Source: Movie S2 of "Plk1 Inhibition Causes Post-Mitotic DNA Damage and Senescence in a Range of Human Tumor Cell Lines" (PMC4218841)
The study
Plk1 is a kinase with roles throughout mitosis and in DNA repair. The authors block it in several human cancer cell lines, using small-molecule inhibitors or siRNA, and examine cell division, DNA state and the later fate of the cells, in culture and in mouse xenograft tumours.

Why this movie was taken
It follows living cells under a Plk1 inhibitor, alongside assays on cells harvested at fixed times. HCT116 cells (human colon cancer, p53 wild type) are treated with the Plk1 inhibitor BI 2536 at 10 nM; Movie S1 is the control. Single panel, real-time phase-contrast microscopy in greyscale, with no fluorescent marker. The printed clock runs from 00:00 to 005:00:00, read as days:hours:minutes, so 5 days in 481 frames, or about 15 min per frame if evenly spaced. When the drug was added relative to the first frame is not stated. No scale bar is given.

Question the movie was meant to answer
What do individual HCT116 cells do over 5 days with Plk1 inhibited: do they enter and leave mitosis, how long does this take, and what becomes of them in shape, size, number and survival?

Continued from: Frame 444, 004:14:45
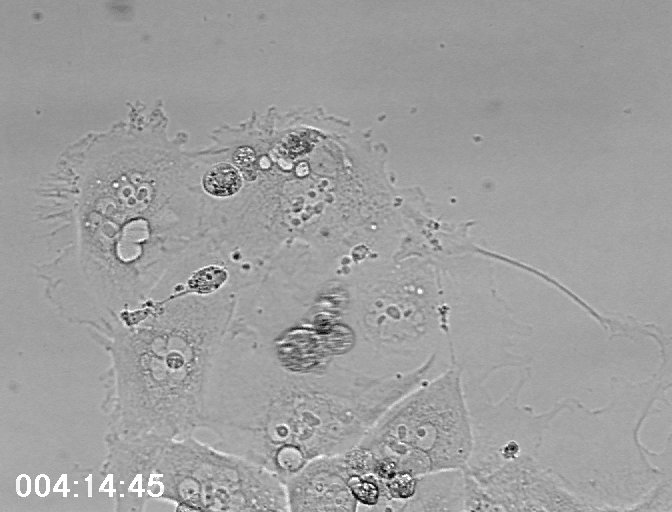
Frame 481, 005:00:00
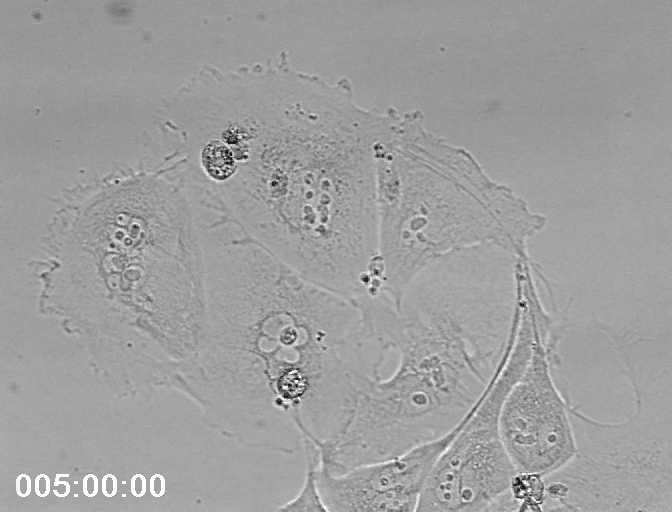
The surviving HCT116 giants end day 5 attached, motile and in interphase, with no clear division anywhere. The multilobed giant makes the largest change, spreading from a narrow block at 17:45 into a broad, rounded cell by 19:30 with its nuclear lobes intact. Failed cytokinesis, growth and p53-dependent arrest or senescence would explain such cells, but ploidy and senescence remain untested.

The clear space in the giant above closes by 15:15, reopens at 15:30 and narrows again by 16:15; a second opening beside it merges with the gap at the cell's margin by about 17:30. Such repeated opening and closing favours a hole in a thin, stretched cell over a vacuole.

Corpses meet different fates. The swollen cluster breaks free by 15:00 and drifts off across the group by about 16:15, so it was not engulfed. The dark clump lies beside the nucleoli by 17:45 and flattens, and a smaller granular body moves from the multilobed giant's margin to beside its nucleus by 23:00; uptake is possible, as is surface transport by actin flow.

Below, a tapered cell draws out a long stalk by 17:45, and by 22:30 two teardrop cells pull from a shared anchorage. The long tether I thought was retracting persists for hours while a lamella spreads along it.

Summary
Plk1 supports chromosome attachment and switches on cytokinesis. HCT116 cells here begin mostly flat and in interphase, then round up one after another; one shows a probable metaphase plate (02:30-03:15), so some align their chromosomes. Rounding lasts from about 1.5 h to nearly 20 h, against roughly 30-60 min in the untreated control. Several cells then pinch in two and rejoin (06:45-07:15; 16:45-17:15), or bleb into dumbbells before flattening (18:15-22:45). Failed cytokinesis is therefore seen, alongside possible slippage after longer arrest. In HeLa, 250 nM BI 2536 at anaphase blocked furrowing completely (PMC1853238), so furrows that form and regress suggest partial inhibition at 10 nM.

From day 1 survivors enlarge into thin giants, about fourfold larger in area by day 2, 10:00. One whose furrow regressed on day 0 becomes the multilobed giant. Others die: one after nearly 20 h rounded (day 1, 04:45), and several from interphase, including collapses at day 1, 20:15-22:45 and day 3, 13:45-14:00. At day 5 the giants remain attached and motile. p53 probably helps hold them in arrest, but nothing here reports it.

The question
The movie largely answers it. Cells enter mitosis, stay there for hours and mostly leave without lasting division. Two cleave into similar bodies: one pair flattens into the island, uncertain as two cells (05:15-06:45), and the other draws together again (day 1, 21:30; day 2, 13:00-16:30). Fates then diverge into death or survival as giants, many with lobed nuclei. The control cells, by contrast, divide repeatedly and nearly fill the field by day 4.

Ploidy, senescence, p53 activity and drug timing are not visible. Cells enter and leave view, overlap blurs some lineages, and each condition is one field. The control also forms a few giant cells by day 2, so giants alone are not specific to the inhibitor; their predominance and the absence of population growth are the difference.

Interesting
1. Failed furrows, not only slippage, seem to make the giants: the multilobed one descends from a cell that pinched and rejoined on day 0. I am fairly confident of the lineage, less so that anaphase occurred. Partial Plk1 activity may let RhoA start a furrow but not hold it. Test with H2B, RhoA and anillin reporters over a range of doses.

2. Flat cells die abruptly, one giant within about 15 min, a day or more after the mitoses of day 0. Damage or aneuploidy stress may accumulate until apoptosis triggers. I am confident of the collapses; the trigger is a guess. Test with H2B, caspase-3/7 and 53BP1 reporters in tracked p53 wild-type and null cells.

3. Giants repeatedly contract onto tethers and respread within hours, and one appears to open and close a hole through itself (day 4, 13:45-17:30) while its nuclear lobes persist. Stretched, thin cytoplasm under tension may rupture and reseal by lamellipodia. Confidence is moderate, as height is unseen. Test with membrane and actin reporters, confocal sections and ROCK inhibition.

